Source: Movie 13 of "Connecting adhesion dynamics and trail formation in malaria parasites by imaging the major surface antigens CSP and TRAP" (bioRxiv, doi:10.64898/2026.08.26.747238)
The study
The authors use orbital ring TIRF microscopy, which selectively excites fluorophores close to the glass, to follow surface proteins of Plasmodium berghei sporozoites from mosquito salivary glands on a flat substrate. TRAP is a membrane-spanning adhesin thought to link the substrate to the parasite's actin-myosin motor and to be cut by a rhomboid protease.

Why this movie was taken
It belongs to the tests of blocking TRAP cleavage. The parasites express GFP-tagged TRAP with its normal cleavage site and are treated with 100 µM TLCK, a serine-protease inhibitor used against rhomboid proteases. Left: GFP-TRAP in TIRF, inverted so that signal is dark. Middle: transmitted light. Right: merge, GFP-TRAP in magenta. The square marks the region enlarged in the paper's figure. More than one parasite may enter the field; none is labelled. The clock (min:s) runs from 00:00 to 03:19, one frame per second. Scale bar 5 µm.

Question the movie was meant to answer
With the protease inhibitor present, where is GFP-TRAP signal near the glass, and how do its position and intensity, including in the square, change over time relative to the parasite?

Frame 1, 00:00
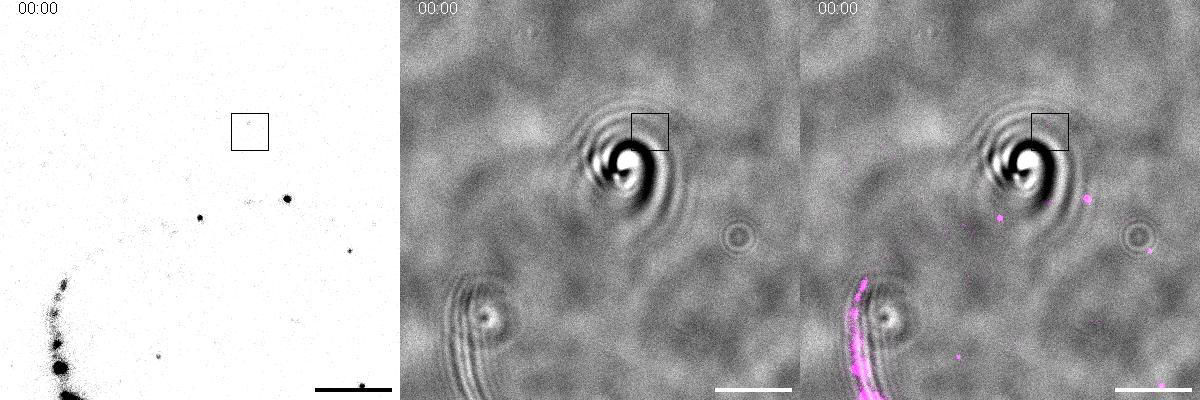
Plasmodium sporozoites are crescent-shaped cells that glide without changing shape, usually in circles on a flat substrate. In the standard model, TRAP's extracellular adhesive domains grip the substrate while its cytoplasmic tail couples to actin beneath the plasma membrane. Myosin anchored to the inner membrane complex drives this linkage rearward, so the cell moves forward, and rhomboid cleavage within TRAP's membrane-spanning segment then frees the spent adhesin. TLCK tests that release step: it inhibits TRAP cleavage (PMC3406075), so TRAP might persist at contacts, accumulate toward the rear or hold the parasite back. Because TLCK is not rhomboid-specific, other proteases could contribute to any effect.

At the start, one sporozoite, partly in view at lower left, shows GFP-TRAP near the glass along its curved body, concentrated in several dense patches. Some of this may be adhesin on the contact face and some TRAP still stored in micronemes just inside the cell; one frame cannot tell them apart. Separate puncta and very faint specks lie off the body, some along an arc continuing its curve. They could be TRAP shed on an earlier pass, though one frame shows neither their origin nor the gliding direction. The coiled object near the square, possibly another sporozoite, shows almost no TRAP beneath it, so it is probably held above the evanescent field. The square is nearly empty, giving a baseline.

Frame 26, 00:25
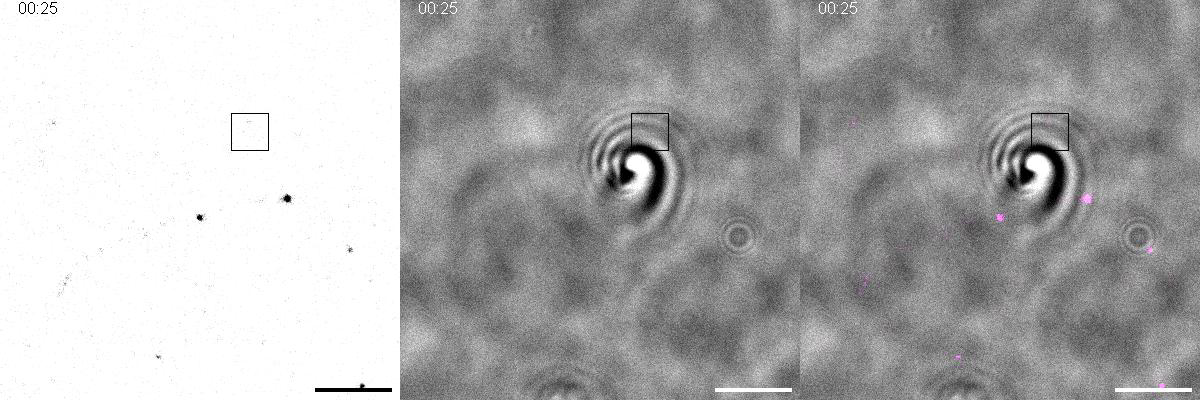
The sporozoite glides out of view along its own curve within about 8 seconds, so TLCK has not stopped this cell's motility. Its upper end retreats about 4 µm in the first 4 seconds, near 1 µm/s, within the range usual for salivary gland sporozoites. That end is therefore the rear, and the arc of specks lies behind it, which supports the earlier idea of a trail. A faint TRAP streak stays where the rear had been and is still there at 00:25, while the dense signal leaves with the cell. Most adhesin thus travelled with the parasite and only a little stayed on the glass, perhaps through residual cleavage or as torn-off membrane; the frames cannot separate these.

The brighter puncta do not move, so they are probably stuck to the glass. The coiled object rocks back and forth in place with almost no TRAP beneath it, as a sporozoite held at one end might. The square remains at baseline.

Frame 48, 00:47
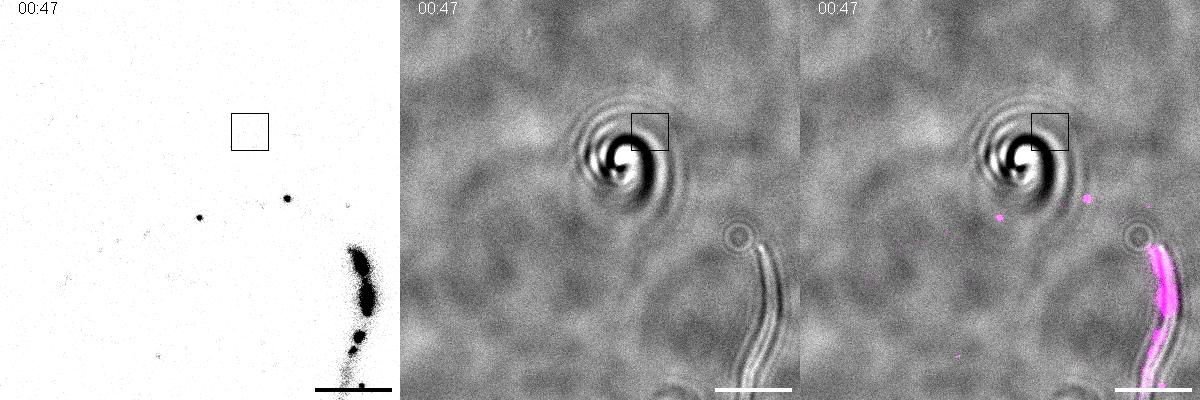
A sporozoite enters from the lower right by about 00:38 and glides up behind a TRAP-rich front, so TLCK again does not prevent gliding. The tip advances about 6 µm in 7 seconds, near 0.9 µm/s, close to the first cell's speed but below the average of about 2 µm/s reported for control sporozoites elsewhere (PMC3406075). Its direction round the arc also matches, so it could be the same parasite completing a circle, but the path off-screen is unseen.

TRAP lies near the glass most strongly in two dense patches in the front half, with smaller spots and a weak band farther back. The visible part shows no rearward build-up of the kind blocked cleavage might produce, though its rear is still out of view. The tip now meets a punctum that was there before this arrival, consistent with an earlier pass along this route.

The first cell's streak has faded to scattered specks, through bleaching or detachment. The coiled object still rocks without TRAP contact, and the square stays near baseline.

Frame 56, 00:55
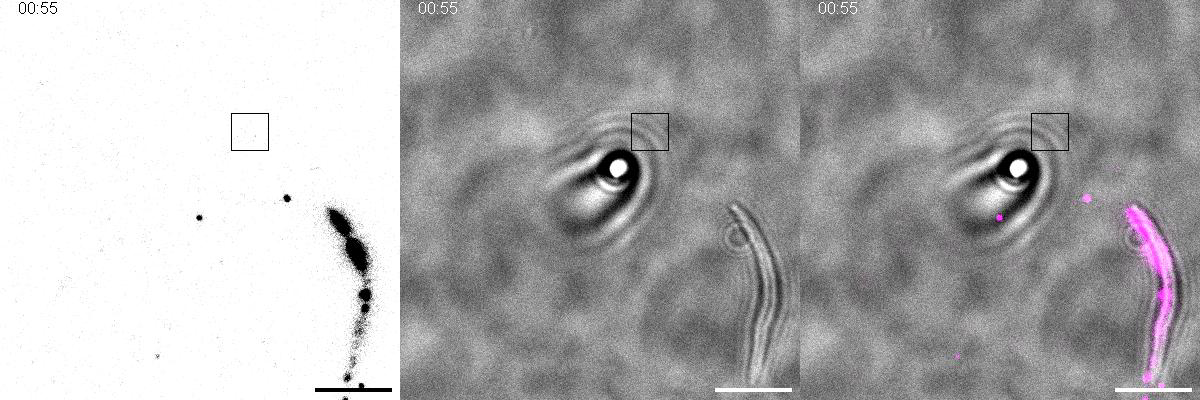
The sporozoite keeps gliding forward but has slowed. Its tip covers about 3 µm in 8 seconds (roughly 0.35 µm/s, against 0.9 before), slowest until 00:52 and then picking up. Untreated sporozoites also alternate slow adhesion-building with fast movement over the adhesions (PMC12583564), so this dip cannot be pinned on TLCK.

The dense TRAP patches travel with the cell. The two front patches and the smaller spots behind them keep their order and roughly their spacing as all advance by about the same distance as the tip. TRAP locked to the glass should instead stay put while the body slides over it, so most of this signal is not fixed to the substrate. A likely source is TRAP still inside the parasite: micronemes store it and gather toward the apical, leading end (PMC4948853). Close membrane contact or surface clusters carried along would look similar.

More of the rear is now in view, with only weak TRAP and small spots, so rearward build-up still lacks support. The coiled object keeps swinging without TRAP contact, and the square stays near baseline.

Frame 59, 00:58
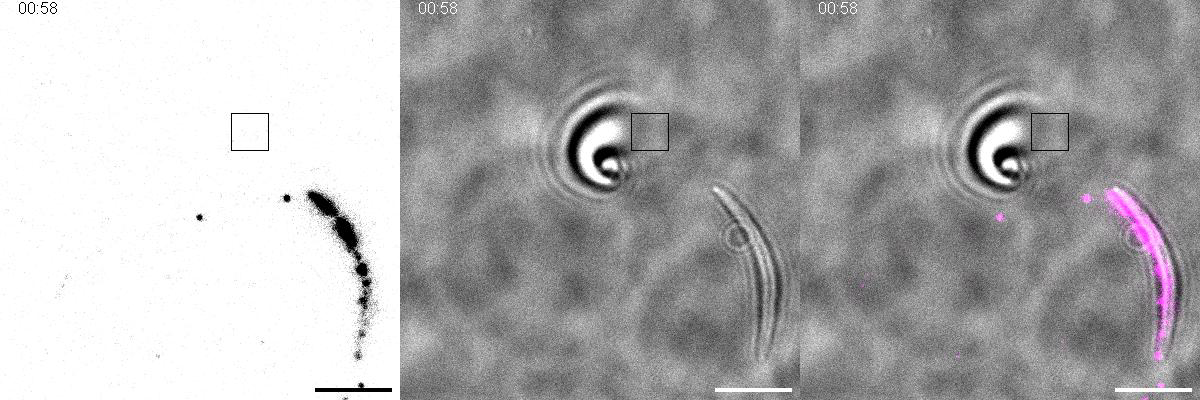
The sporozoite keeps gliding and speeds up again, its tip covering about 1.8 µm in 3 seconds (roughly 0.6 µm/s). The slowdown was therefore temporary, not a progressive stall from TLCK. Its rear is now clear of the field edge and advances nearly as far as the front, so the cell is not being held back at its tail.

The TRAP patches still move with the body. With the whole cell in view, TRAP remains densest in the front half and ends in a row of small spots toward the rear, with no build-up there. A punctum just behind the rear stays put as the cell leaves. It has been on the glass since the first frame, so this pass did not deposit it.

The "coiled" object unfolds into a crescent, making a sporozoite likely. It swings about one nearly fixed end, yet shows no TRAP there, so that tether may lie beyond the evanescent field or carry too little TRAP to detect. The square stays at baseline.

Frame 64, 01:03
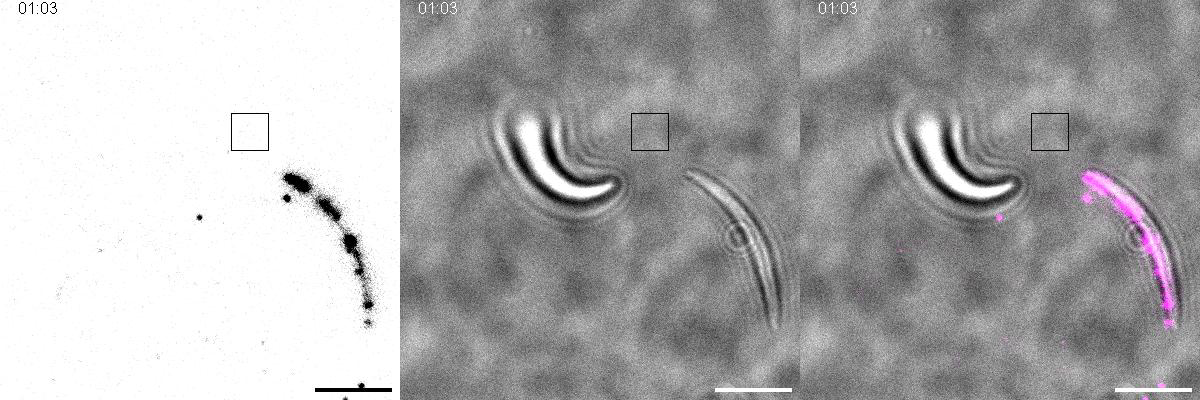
The gliding sporozoite slows again, its tip covering about 1.9 µm in 5 seconds (roughly 0.4 µm/s) and the rear about as much. Speed thus keeps fluctuating without a stall, and the tail is not left behind. It passes beside the stationary punctum without shifting it, so that deposit is not picked up.

The TRAP patches still advance with the body, but the front two become smaller and more separated, while a small spot near the rear becomes more distinct. The front membrane has probably lifted slightly from the glass, or clusters have dispersed; bleaching alone would not strengthen the rear spot. This is at most a hint of rearward redistribution, as most TRAP remains in the front half.

The tethered sporozoite unfolds abruptly between 01:00 and 01:01, its free end sweeping round while the other stays within about 1.5 µm. It still shows no detectable TRAP contact. The square remains at baseline, with the glider's tip now about 2 µm away.

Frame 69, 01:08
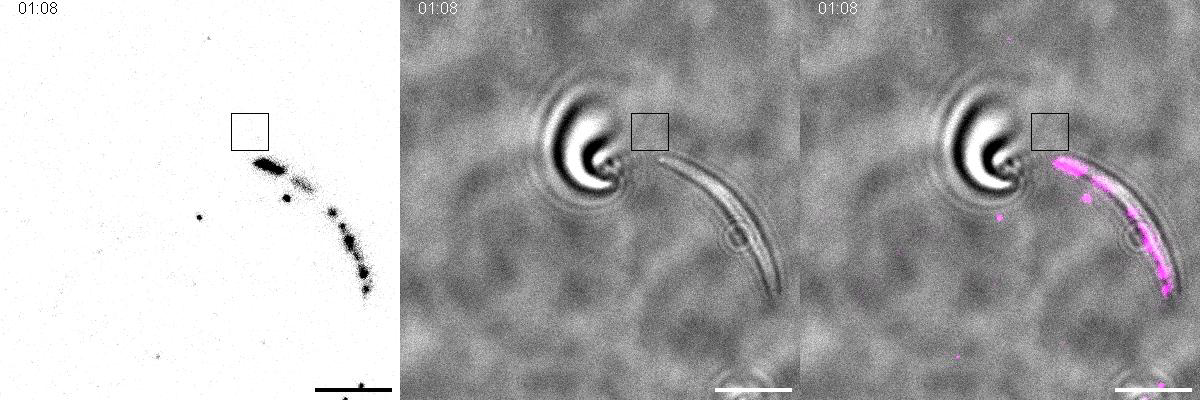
The gliding sporozoite keeps moving at about 0.45 µm/s, front and rear each advancing roughly 2.3 µm in 5 seconds, so neither end is being held back under TLCK. Its TRAP pattern changes more than its speed. The leading patch stays dense, the second fades markedly, and the mid-body patch weakens while the spots in the rear half become more distinct. Loss in one place with gain in another argues against simple bleaching. Probably the membrane behind the front is lifting while the rear half settles closer to the glass, although rearward TRAP transport could contribute. The mid-body patch and the spot behind it each move forward a little over 2 µm, as far as the cell itself. The dense spot now at the earlier patch's place on the glass is this next spot moving up, so no anchoring shows here. There is still no build-up at the rear tip.

The tethered sporozoite's free end swings back. Its apparent coiling and unfolding are better read as a stiff crescent tilting, not bending. It still shows no TRAP contact. The square stays at baseline, with the glider's tip now under 1 µm away.

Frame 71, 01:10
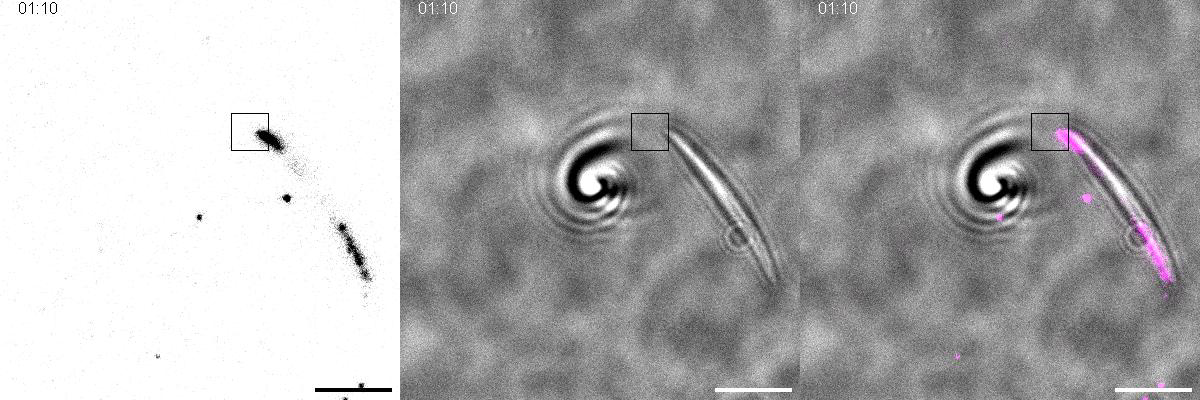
The gliding sporozoite now touches the glass mainly at two ends, with its middle lifted. TRAP contact drops nearly to background behind the leading patch by 01:09 and recovers only faintly, while the leading patch and a stretch of the rear third stay strong. At the same time the body looks straighter and its middle changes in transmitted contrast. A stiff crescent rolling so that it arches over the glass would explain all three, though true bending is possible. This supports lifting, rather than bleaching or TRAP loss, as the cause of the earlier mid-body fading.

The tip swings sideways, toward the outer side of the arc, about 1.5 µm in the first second and less in the next, while the rear creeps forward only about 0.9 µm in total. The front's grip therefore probably slipped or released and re-formed; contact with the tethered sporozoite could also have deflected it. The rear patches still edge forward, so they are not firmly anchored.

The leading patch has now entered the square, ending its baseline. The tethered sporozoite tilts further, without TRAP contact.

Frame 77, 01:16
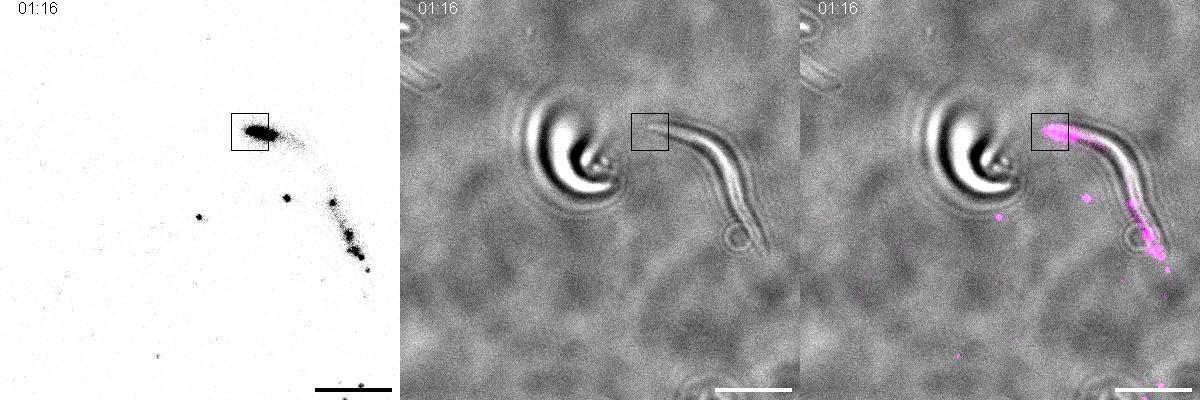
The glider is now bending because its rear advances faster than its front. The rear moves about 1.9 µm in 6 seconds and the tip about 0.9 µm, so the ends draw roughly 1 µm closer and the middle bows outward, mostly by 01:14. The body even takes on a slight S shape, which a rigid, planar crescent could not produce by rolling, so the earlier straightening probably included true bending too.

Probably the front grips and resists while motors farther back keep pushing. The leading TRAP patch remains dense, reorients with the tip and creeps deeper into the square, so it resists forward motion without being fully locked. TRAP contact stays weak beneath the raised middle. The rear spots mostly advance, but one small spot stays fixed from 01:13 as the tail leaves it, consistent with a little TRAP being shed or torn off despite TLCK.

The tethered sporozoite swings away by 01:13, yet the bend persists, so contact with it is not sustaining the bend.

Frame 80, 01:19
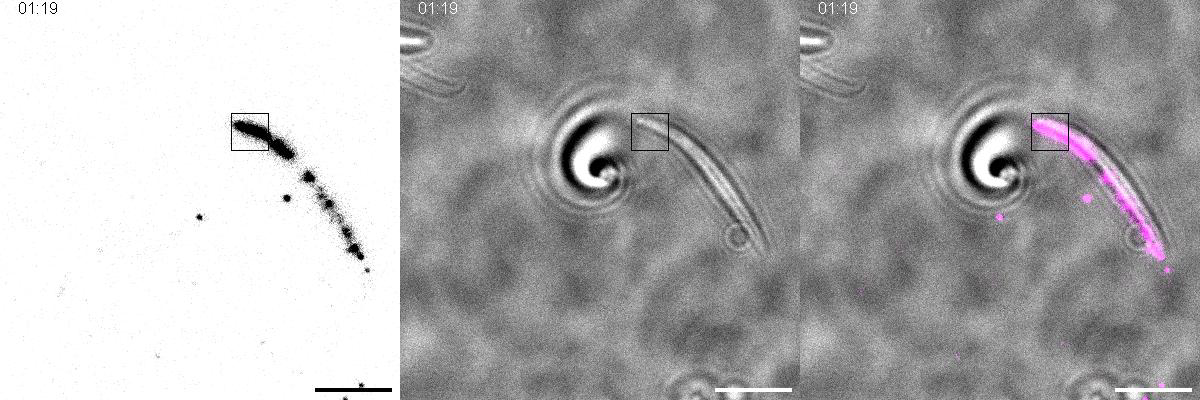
The glider is releasing its bend: the front now advances while the rear holds still, reversing the previous imbalance. Its tip creeps about 0.8 µm in 3 seconds while the rear spots stay almost fixed on the glass, so the ends separate by nearly the distance they had drawn together and the S shape relaxes into a smooth, shallow curve. Probably the front grip yielded or re-formed farther ahead, letting stored elastic strain push it forward; continued motor activity could contribute.

As the middle settles, TRAP contact spreads backward from the leading patch at 01:17, reaches the mid-body by 01:18 and forms a nearly continuous chain by 01:19. This rapid return supports earlier lifting over bleaching or permanent TRAP loss. Rearward TRAP flow could help, but the leading patch does not visibly empty. It now extends across the square to its forward edge.

The small spot behind the tail remains fixed. The tethered sporozoite swings back near the tip, still without TRAP contact.

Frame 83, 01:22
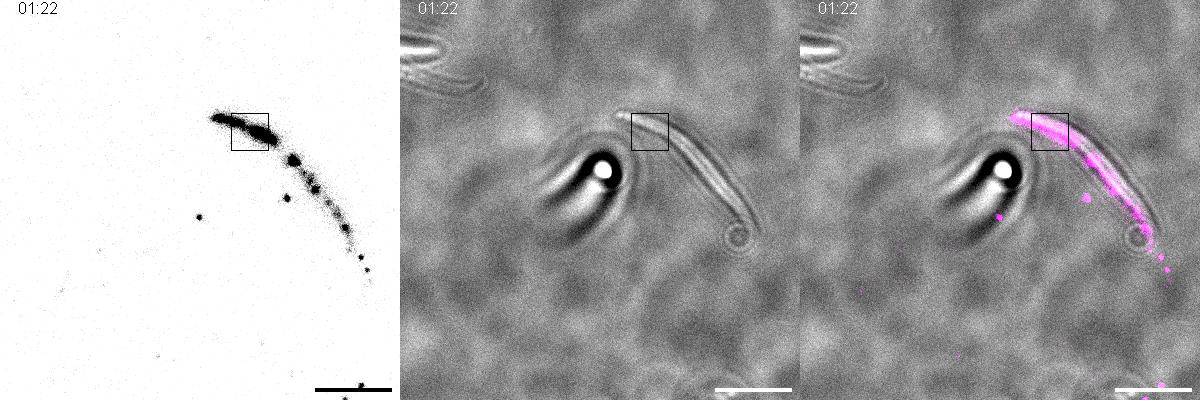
The glider has resumed coordinated forward movement, so both ends are no longer pulling against each other. Tip and rear each advance about 1.5 µm in 3 seconds (roughly 0.5 µm/s), with the rear picking up speed over the interval, and the body keeps its shallow curve. This probably means that grip at the front now turns over as the motors push, despite TLCK.

As the tail leaves, a second TRAP spot stays fixed on the glass beside the earlier one, while the neighbouring spot on the cell travels on. The rear was nearly still just before this, so that spot may have been a lingering adhesion that gave way, leaving TRAP behind. Residual cleavage and membrane tearing both remain possible.

The front TRAP patch now reaches over 1 µm beyond the square, and the second patch moves into it. The square's sustained signal therefore comes from different patches passing with the body rather than one anchored adhesion. The tethered sporozoite swings clear, still without TRAP contact.

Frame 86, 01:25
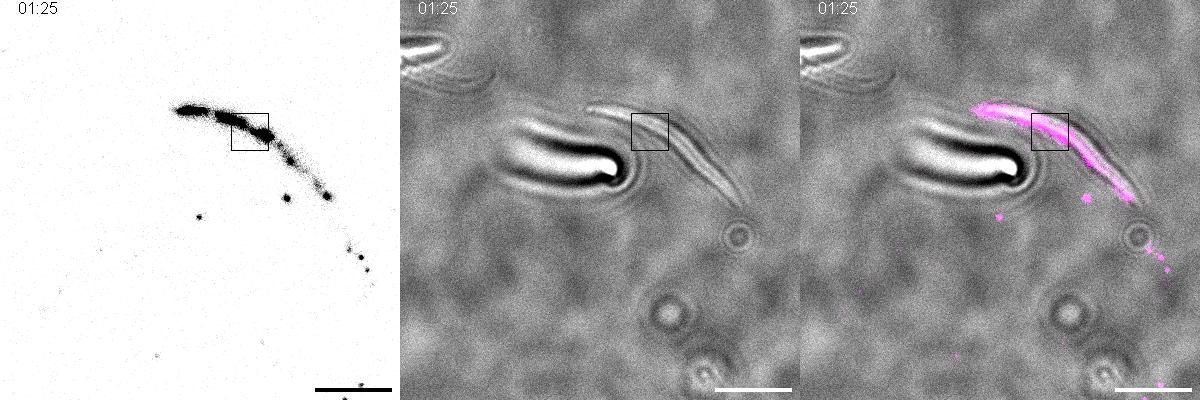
The glider is accelerating with both ends in step, so grip is now turning over along the whole cell despite TLCK. Its tip advances about 0.5, 0.8 and then 1 µm in successive seconds, and the rear TRAP spot covers about the same total (roughly 2.4 µm). The speed is thus back near the first cell's and this one's on entry, so the earlier bending left no lasting stall.

TRAP patches again travel with the body. In the square, the second patch is moving out ahead while a third, stronger than before, moves in behind it. Contact thins in the rear half, probably from lighter contact there, leaving one compact spot near the tail and still no rearward build-up.

The earlier deposits stay put, and a third, very faint one is left as the tail withdraws, so only a little TRAP is lost.

The tethered sporozoite sweeps across the front at 01:23 without visibly deflecting the tip or disturbing its TRAP. That weakens collision as the cause of the 01:10 swing, though the two may overlap at different heights.

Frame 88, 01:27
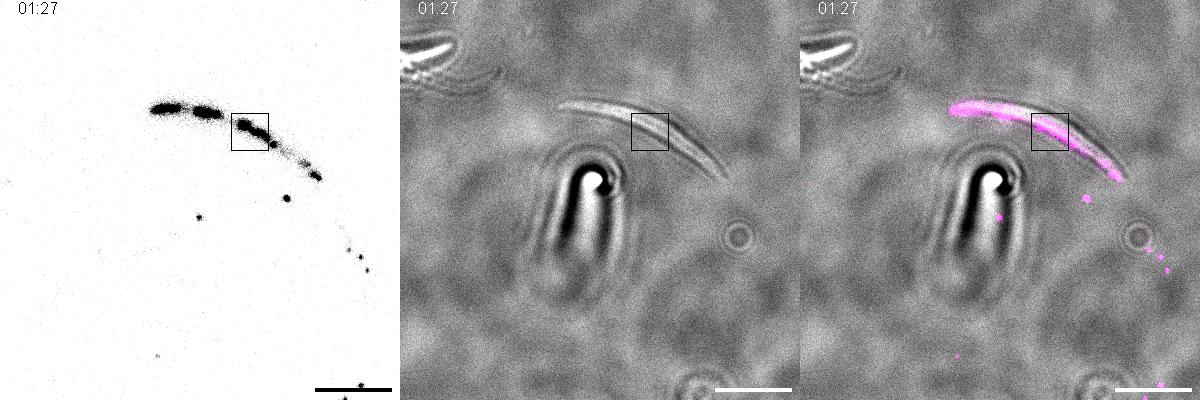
The glider keeps its whole-cell grip turning over despite TLCK: tip and rear TRAP spot each advance about 1.5 µm in 2 seconds, near 0.9 µm/s in the first and slower in the second. Both ends slow together, so neither is being held back, and the slight waviness along the body relaxes into a smooth crescent.

The two leading TRAP patches travel about as far as the tip, leaving a clear gap behind the second as it exits the square. The square now holds the third patch, which lengthens: its front edge moves forward while its rear edge barely shifts between 01:26 and 01:27. Probably more membrane is settling onto the glass there as the body straightens out, though some TRAP briefly held by the substrate would look similar.

The tail leaves no clear new deposit. The tethered sporozoite sweeps across the front again at 01:26 without deflecting it sideways, further weakening collision as the cause of the earlier swing.

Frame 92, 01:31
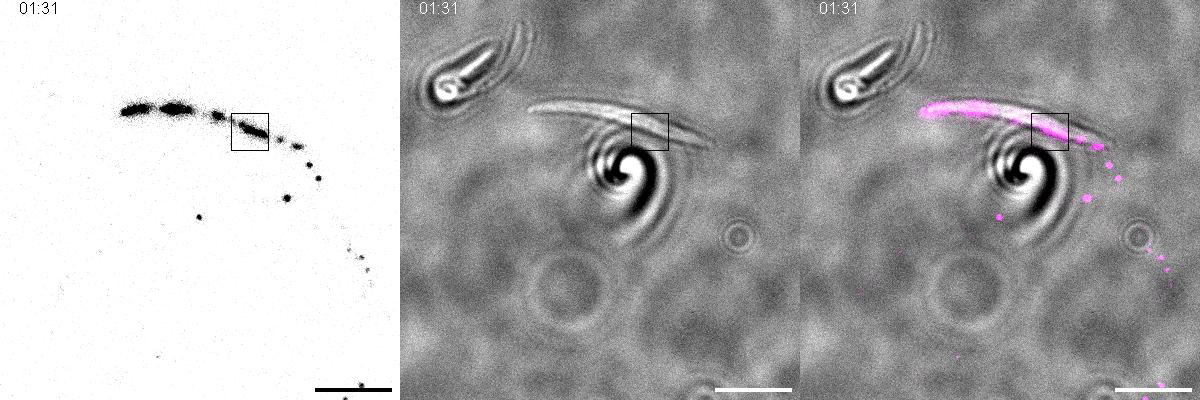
The glider's tail sticks to the glass and then breaks free, leaving TRAP behind. Two spots beneath the tail stop advancing at about 01:28 while the tip continues at roughly 0.5 µm/s. By 01:30 the tail flicks almost 1 µm toward the outer side of the arc, the body is straighter, and both spots stay put. Probably front-driven pull built tension until these rear adhesions gave way. Cleavage-site mutants of TRAP also get stuck at the rear and then disengage (PMC3406075), so this fits partly blocked cleavage, though one event cannot show it; residual cleavage or membrane tearing could each release the spots. New spots form beneath the freed tail by 01:31.

The two leading patches keep pace with the tip, but the third patch splits: a small front piece moves on while the rest stays in the square, almost fixed on the glass, as the cell advances about 2 µm. This favours brief TRAP anchoring there, although a stationary zone of close membrane contact would look similar.

The tethered sporozoite tips end-on and swings round, and another probable sporozoite, at the field edge since about 01:13, drifts nearer ahead; neither shows TRAP contact.

